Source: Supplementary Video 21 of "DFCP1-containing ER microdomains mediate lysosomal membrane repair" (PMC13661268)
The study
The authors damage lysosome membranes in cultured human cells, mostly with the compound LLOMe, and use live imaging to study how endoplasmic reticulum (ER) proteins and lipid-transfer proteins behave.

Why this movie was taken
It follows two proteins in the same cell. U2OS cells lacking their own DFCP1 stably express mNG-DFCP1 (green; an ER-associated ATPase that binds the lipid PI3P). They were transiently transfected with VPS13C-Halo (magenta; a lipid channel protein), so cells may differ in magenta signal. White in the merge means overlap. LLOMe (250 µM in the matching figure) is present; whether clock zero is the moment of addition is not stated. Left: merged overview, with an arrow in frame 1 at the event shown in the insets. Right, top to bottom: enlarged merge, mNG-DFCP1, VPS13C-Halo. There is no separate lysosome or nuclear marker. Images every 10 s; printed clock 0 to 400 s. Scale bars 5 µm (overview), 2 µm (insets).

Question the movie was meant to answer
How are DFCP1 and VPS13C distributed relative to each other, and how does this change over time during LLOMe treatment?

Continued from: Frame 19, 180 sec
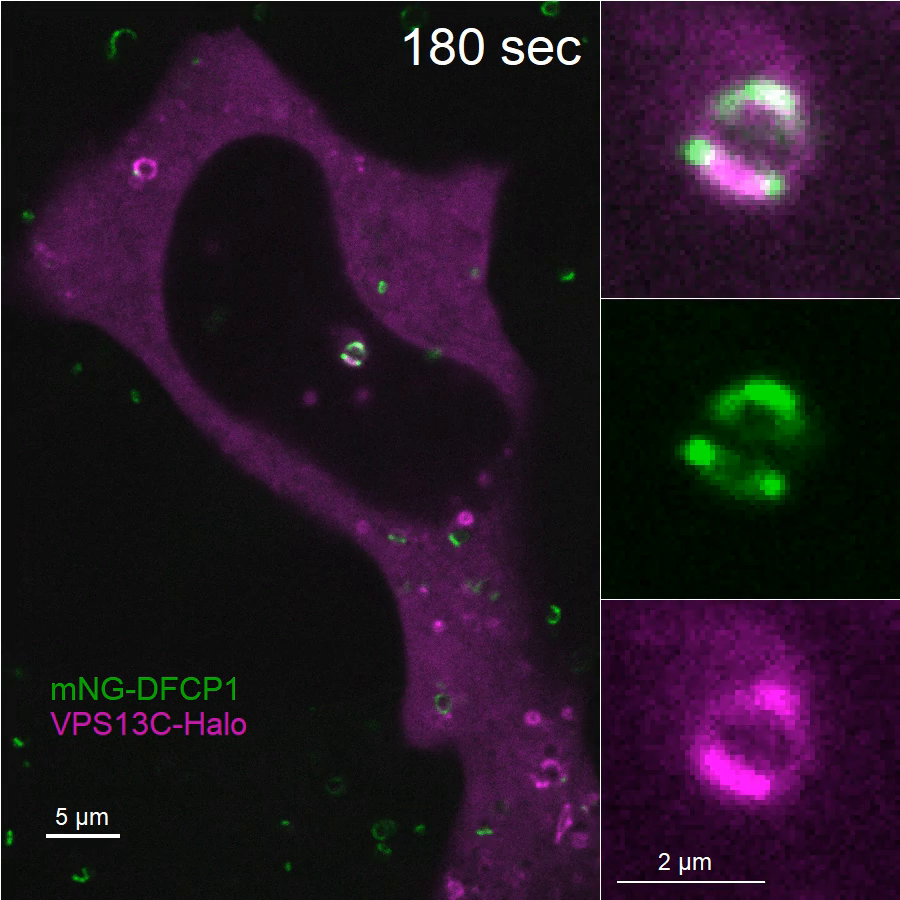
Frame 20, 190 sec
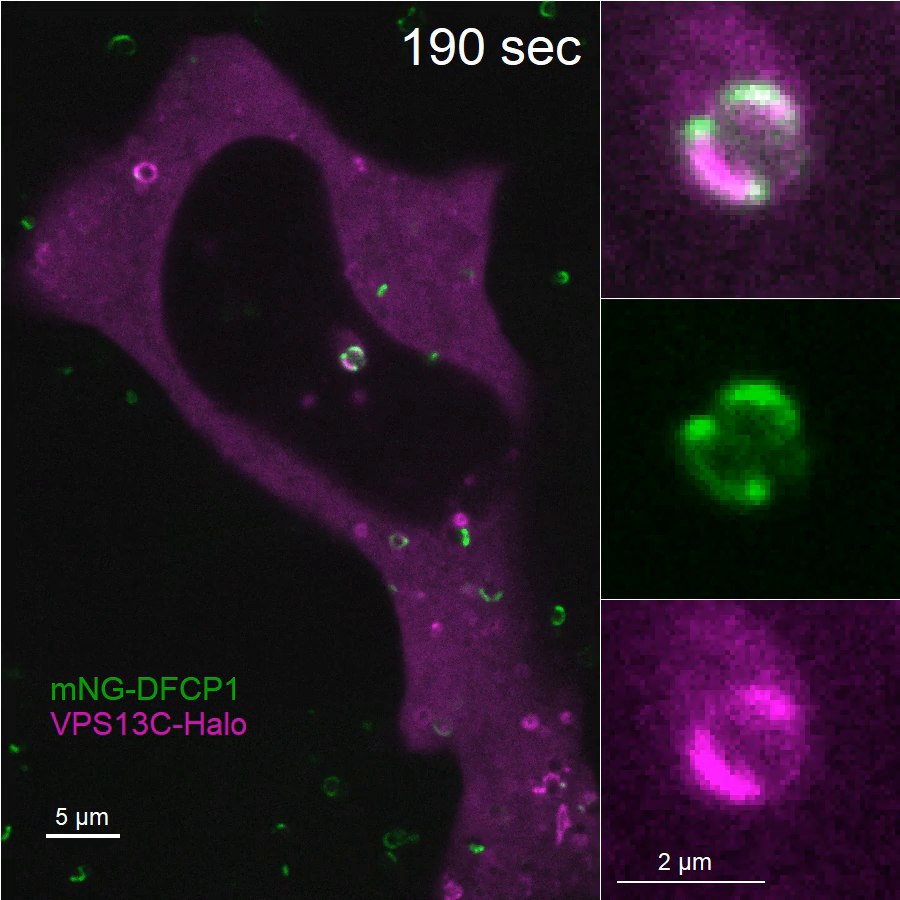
The first domain keeps its organisation while shifting along the damaged vesicle's rim: two DFCP1 spots still flank a dense VPS13C bar, and the whole set has moved together, bringing one spot closer to the second domain. The arrangement surviving this shift makes a one-frame effect of tilt less likely and strengthens the idea of a VPS13C-rich patch bordered by DFCP1. The moving unit could be the whole vesicle rotating, or a patch sliding over it; the second domain moves less clearly, so the frames do not settle this.

The separation is partial, because a thin DFCP1 arc still joins the spots along the VPS13C-rich stretch. The bar now curves with a rounder outline, so the flattening at 170–180 s was transient.

At the second site, VPS13C still overlaps only one half of the DFCP1 crescent, without flanking spots. In the lower arm, one DFCP1 rod opens into a ring while a neighbouring ring becomes a rod, further supporting turning.

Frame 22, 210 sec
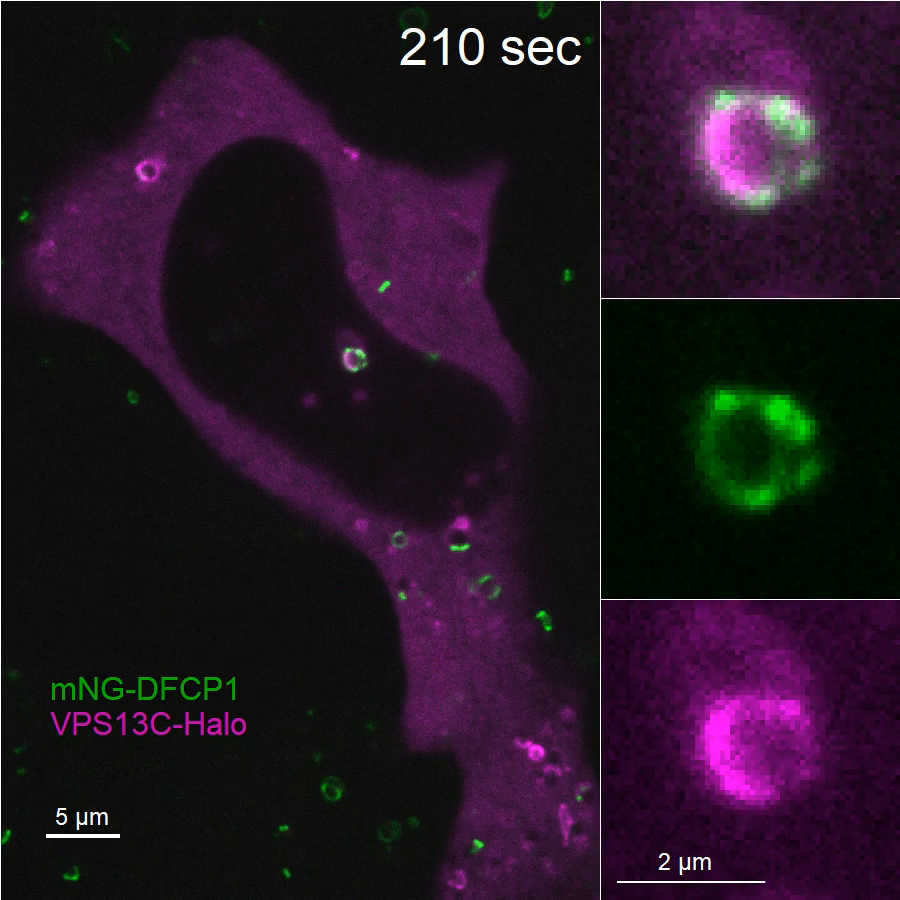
The VPS13C-rich patch is widening, with DFCP1 still marking its ends. The two flanking spots sit about 1.1 µm apart at 190 s and about 1.4 µm apart at 210 s, while VPS13C between them stretches from a compact bar into a long crescent. This keeps DFCP1 at the edges as the patch grows, as expected if VPS13C occupies the interior and DFCP1 favours a boundary. The spots also dim by 210 s and the thin outer DFCP1 arc joining them becomes clearer, so segregation is partial. VPS13C haze now extends inside the rim, suggesting that some of the patch is seen face-on, so tilt may exaggerate the widening.

The second domain moves around the rim in the same direction as the nearer spot. This favours rotation of the whole vesicle over a patch sliding alone, although the far spot barely moves. A faint DFCP1 patch also becomes distinct beyond the second domain, where VPS13C remains weak.

In the lower arm, a DFCP1 ring becomes a rod and then a ring again within 20 s, consistent with rapid turning.

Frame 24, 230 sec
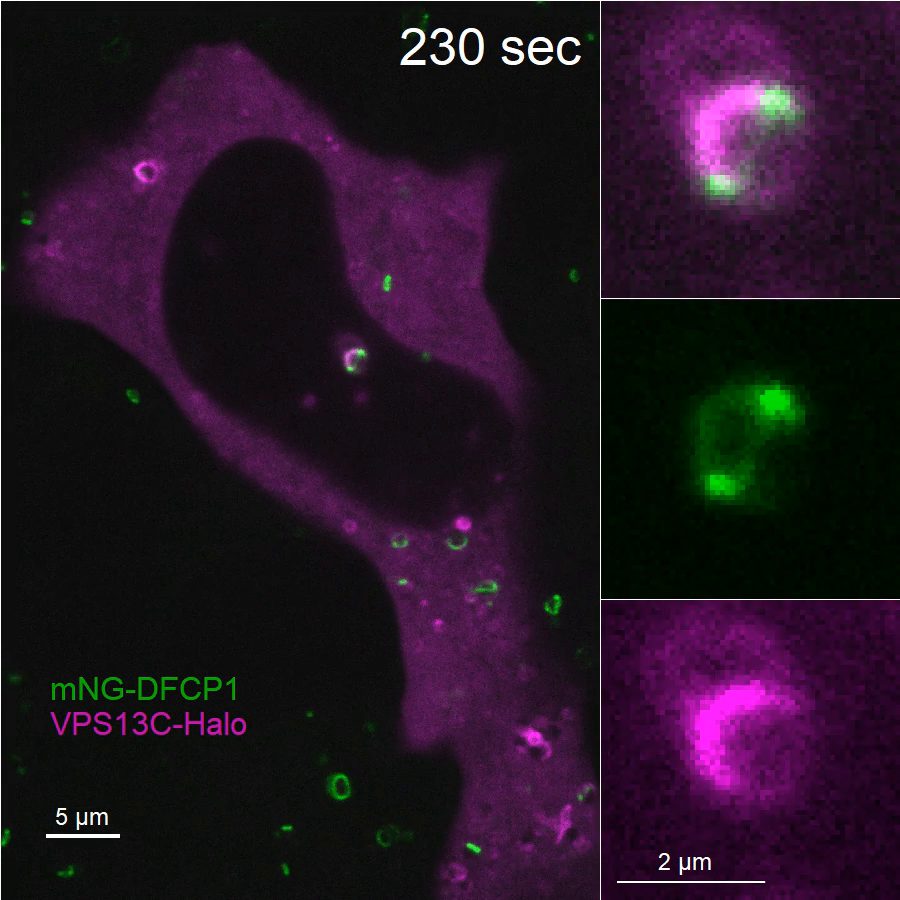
The damaged vesicle now shows one VPS13C-rich crescent with DFCP1 concentrated at both ends. Over the first 10 s the upper DFCP1 spot shifts round the rim and meets the second domain, which broadens into a lobed patch. By 230 s one compact spot remains there. The two may have coalesced, but the rim beyond them dims in both proteins at the same time, so part of the second domain may equally have tilted out of view. VPS13C sharpens into a thick, continuous crescent extending to this spot.

The lower spot moves the same way round the rim, mostly after 220 s, strengthening the case for whole-vesicle rotation. The spots are about 1.3 µm apart and almost opposite each other, so their distance has reached the width of the vesicle and can no longer report whether the patch is widening. Faint DFCP1 now joins them along both the crescent and its inner side, suggesting a tilted ring bordering the VPS13C patch.

In the lower arm, a DFCP1 rod opens into a cup around a lumen that excludes VPS13C, beside a VPS13C-positive neighbour. This DFCP1 therefore probably lines its own vesicle, which has little VPS13C.

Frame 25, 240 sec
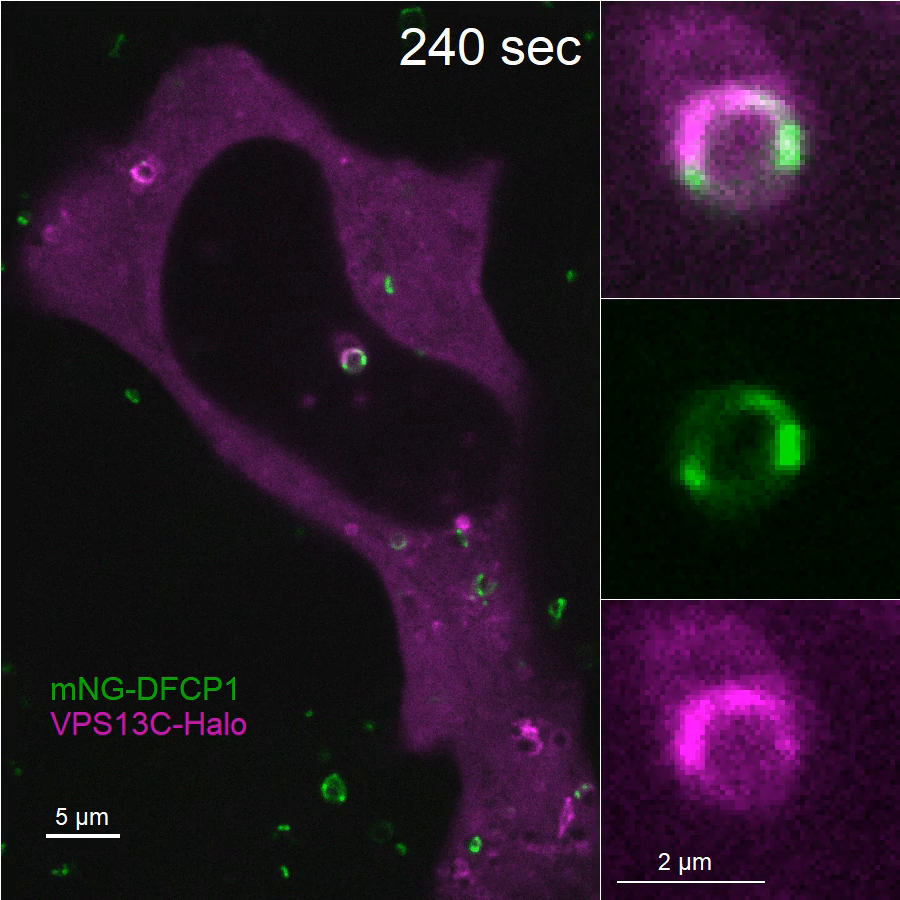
The damaged vesicle keeps its complementary layout as it rounds up. VPS13C is densest on the flank where DFCP1 is faint, while the strongest DFCP1 patch lies nearly opposite, where VPS13C forms only a weak focus. Between them, DFCP1 now runs as an arc from the patch toward the VPS13C crescent, and the two overlap as one tapers into the other. This looks more like a graded transition between two membrane states, perhaps differing in PI3P or ER contact, than a sharp boundary.

The DFCP1 spot at the crescent's other end and the VPS13C crescent both move the same way round the rim, again favouring rotation. The strongest patch appears much further round, about 1.3 µm across the vesicle from that spot, and the far rim reappears with faint DFCP1 and VPS13C. This patch is therefore probably the second domain returning to view rather than the 230 s spot moving that far.

In the lower arm, two DFCP1 rods open into ring-like forms, while a cup beside a VPS13C spot shrinks to a short fragment, consistent with turning.

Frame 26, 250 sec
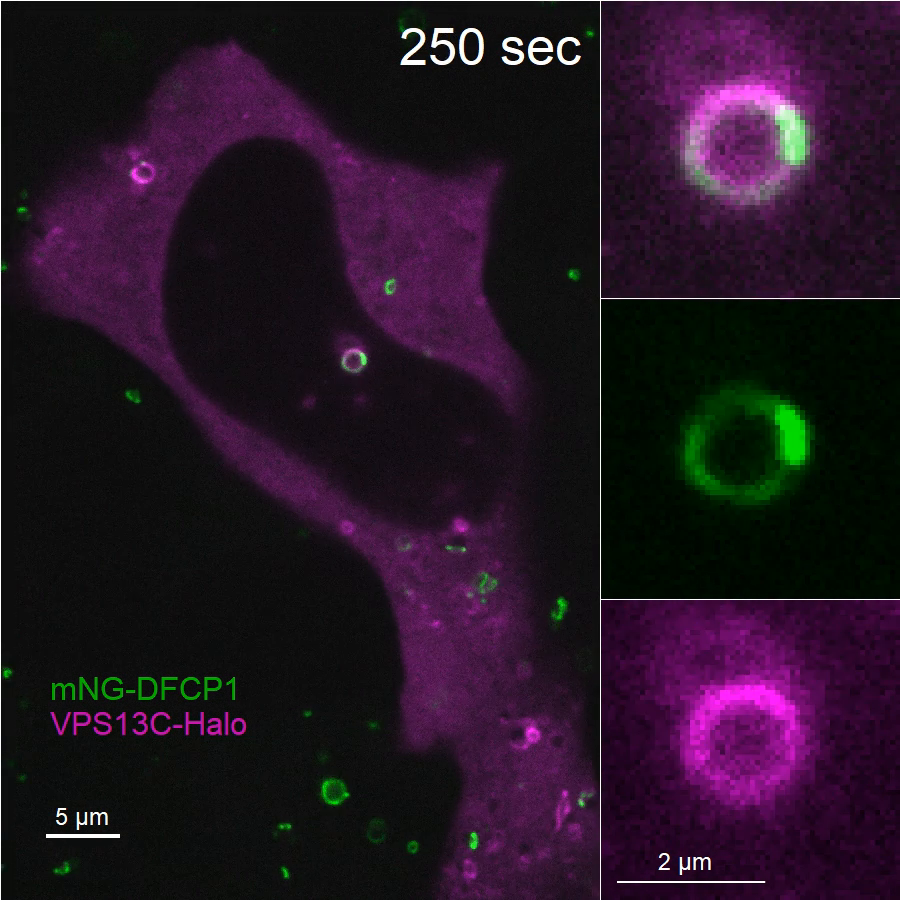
DFCP1 now lines the damaged vesicle almost continuously while keeping one dense reservoir. The spot at the far end of the VPS13C crescent disappears as a thin DFCP1 arc appears along that flank and the far rim. Total DFCP1 does not rise with this, so the lining fits protein already bound spreading out, or a bordering DFCP1 ring seen nearly face-on, better than new recruitment. Meanwhile, the arc that ran from the main patch toward VPS13C fades as that patch lengthens and brightens, so some of this DFCP1 may have condensed into it.

VPS13C becomes a more even ring, losing intensity on the flank where DFCP1 rises but staying strongest on the stretch where DFCP1 is faintest. The two proteins now share most of the membrane at moderate levels while their peaks stay apart. A more equatorial view probably contributes, since both rings are rounder with clearer centres.

The VPS13C peak shifts further round the rim while the DFCP1 patch hardly moves, so rotation in the image plane cannot by itself explain this step; the proteins must also redistribute, or the vesicle tilt.

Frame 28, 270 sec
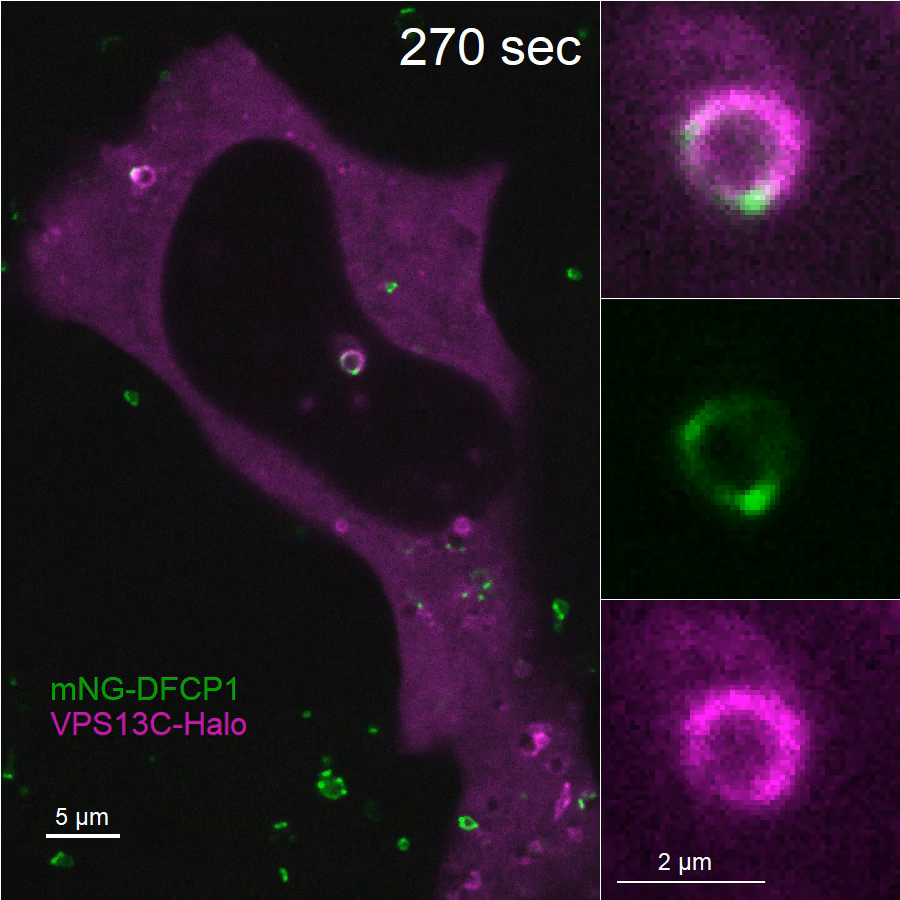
The damaged vesicle returns to a boundary layout: a longer VPS13C crescent with a DFCP1 domain at each end. DFCP1's dense patch shortens and travels about a fifth of the way round the rim, mostly after 260 s, and VPS13C extends onto the flank it vacates. The smaller DFCP1 domain opposite shifts the same way but less far, so rotation alone does not explain this. Total DFCP1 also falls by about a third in these 20 s, to under half of its 160 s level, while total VPS13C holds steady. VPS13C therefore probably spreads as DFCP1 leaves, with tilt contributing. Overlap at the patch's edge shows that exclusion is incomplete. The near-continuous DFCP1 lining at 250 s was transient, like that at 160 s.

In a neighbouring cell without visible VPS13C-Halo, a large DFCP1 ring becomes knobbly and breaks into spots, so this clustering needs no tagged VPS13C, though endogenous protein may be present. Across the nucleus, the vesicle that gained its VPS13C ring by 110 s had carried only a small, fluctuating DFCP1 spot; this now brightens and broadens over the ring. Its VPS13C coat therefore also precedes extensive DFCP1, so this order is not unique to the marked vesicle.

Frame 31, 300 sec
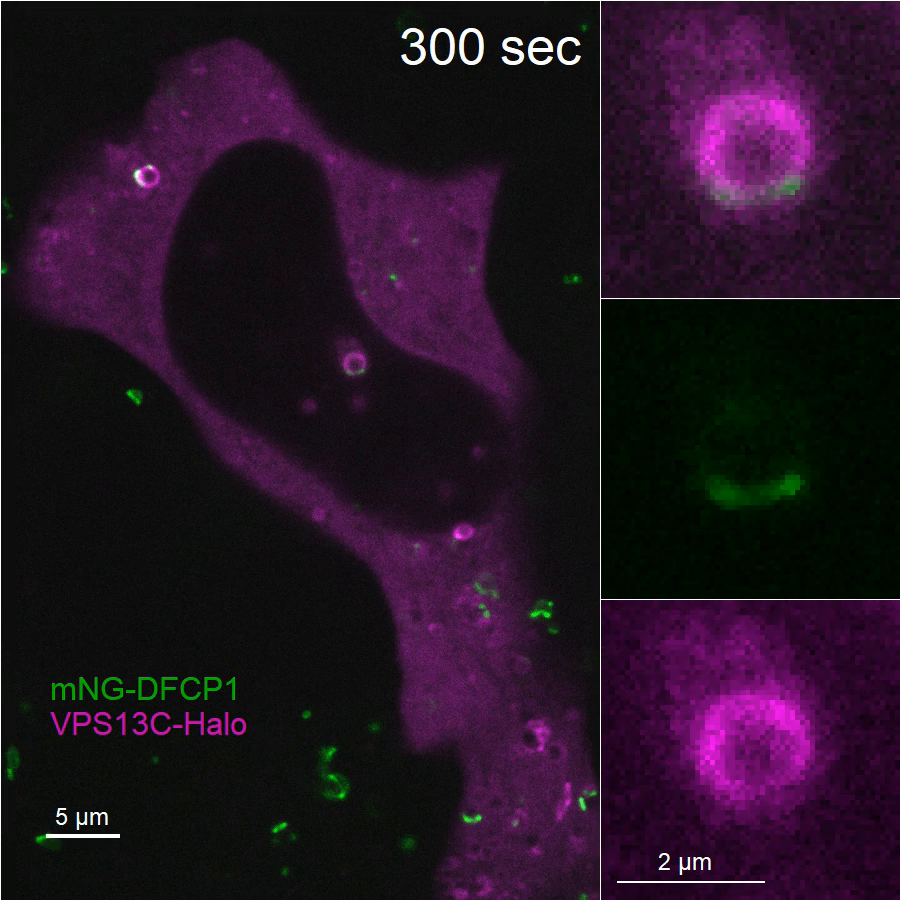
VPS13C now covers most of the damaged vesicle, while DFCP1's decline continues and it becomes confined to a small zone. At 280 s, two DFCP1 spots still mark the ends of a C-shaped VPS13C domain. By 290 s they give way to a dim DFCP1 U along most of the rim as VPS13C closes into a fairly even ring. By 300 s DFCP1 is a short arc with brighter ends, on the one stretch where VPS13C is weakest, and its total is about a fifth of the 160 s level. Spots, U and arc could be views of one tilting DFCP1 band bordering the VPS13C domain. The VPS13C-rich stretch between the DFCP1 ends has grown from about a third of the rim at 190 s to three quarters, which suggests real expansion too. DFCP1 has probably partly dissociated or left focus; bleaching is unlikely because DFCP1 brightens on another vesicle over the same frames.

On that vesicle, across the nucleus, DFCP1 now forms an arc along one flank of the VPS13C ring, suggesting a similar rim-following stage. In a VPS13C-Halo-negative neighbour, a knobbly DFCP1 ring opens into bars, so DFCP1 remodelling continues without the tagged protein.

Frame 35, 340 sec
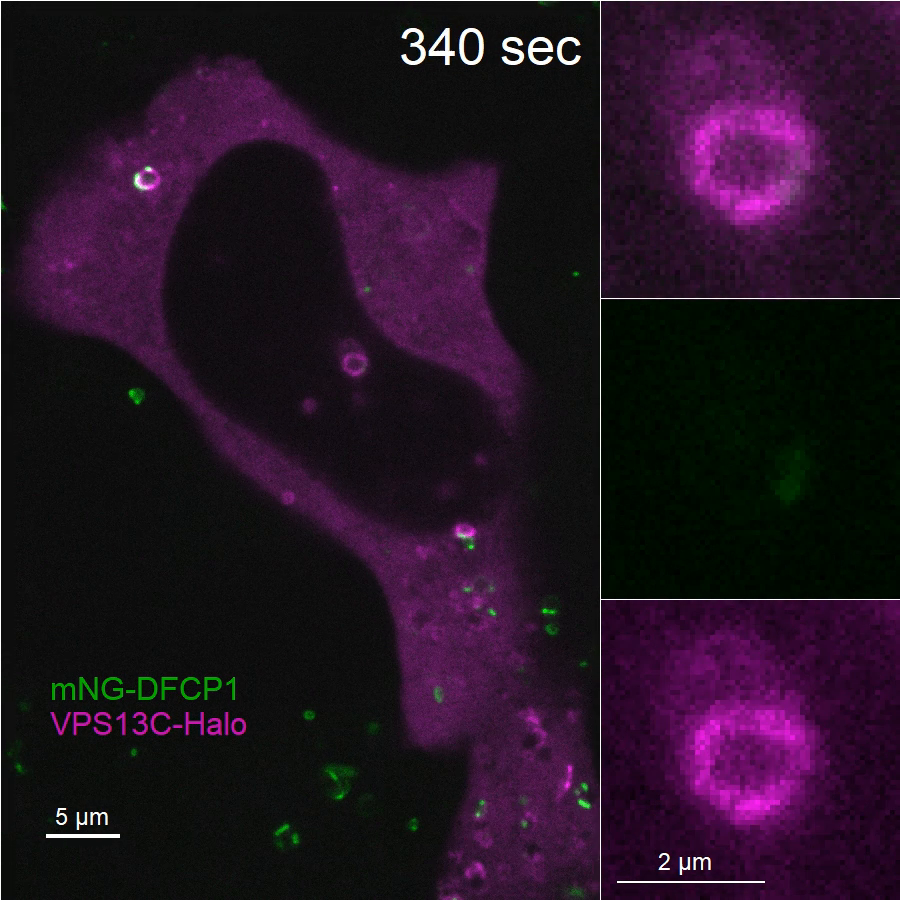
VPS13C is closing over the last part of the damaged vesicle's rim as DFCP1 retreats into a shrinking remnant. At 310 s two DFCP1 spots, about 0.9 µm apart, flank a VPS13C-poor gap; by 320 s a dimmer DFCP1 bar fills the opening of a C-shaped VPS13C domain. At 330 s VPS13C forms a nearly complete ring and DFCP1 is undetectable. A faint DFCP1 patch reappears on the opposite flank by 340 s, again where VPS13C is weak, so some had probably tilted out of view.

The simplest model is a DFCP1 boundary that once surrounded a growing VPS13C patch and now contracts around the last uncovered membrane. Whether VPS13C displaces DFCP1, or both follow a lipid change such as PI3P loss, is unresolved.

DFCP1 loss is local: it keeps increasing on the vesicle across the nucleus. At the nucleus's lower end, the DFCP1-lined vesicle that has sat beside a VPS13C-positive one is still a separate ring at 320 s. By 330–340 s both proteins concentrate where the two vesicles abut, so sites are at different stages.

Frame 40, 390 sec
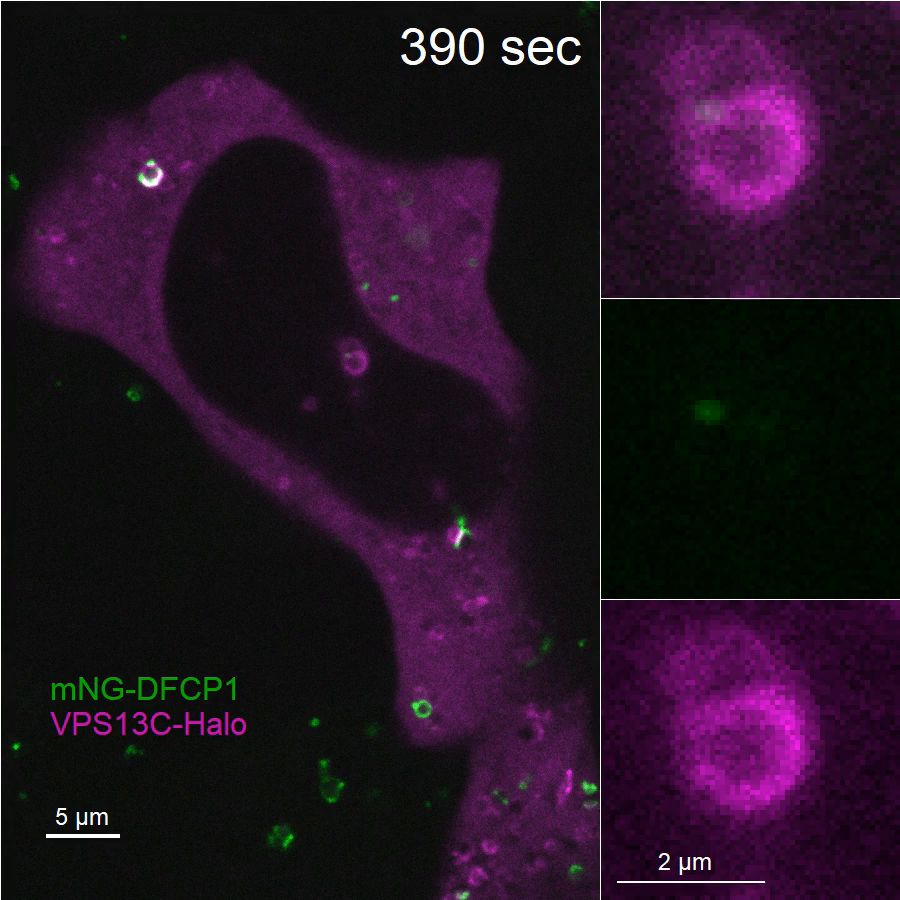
The marked vesicle has reached a late state in which VPS13C coats most of its membrane and only a trace of DFCP1 remains. The faint DFCP1 patch is nearly gone by 350 s, and VPS13C forms a fairly even ring through 370 s. A small DFCP1 spot then builds from 380 to 390 s on the opposite flank, where VPS13C has become weakest. This again fits a DFCP1 remnant at the edge of VPS13C coverage, either rotating into view or re-forming, so closure is incomplete or reversible. The spot lies where a dimmer VPS13C-positive vesicle abuts the rim, so it could instead belong to that contact.

Other vesicles remain rich in DFCP1. Across the nucleus, the overlap extends into a bright U along one vesicle's rim. At the nucleus's lower end, the DFCP1 cup becomes a bar overlapping VPS13C, with DFCP1-only extensions at its ends. This bar lies where a VPS13C-coated vesicle meets a vesicle previously lined by DFCP1, so it may be a contact between two organelles rather than a patch on one. DFCP1 loss is therefore probably timed vesicle by vesicle rather than across the whole cell.

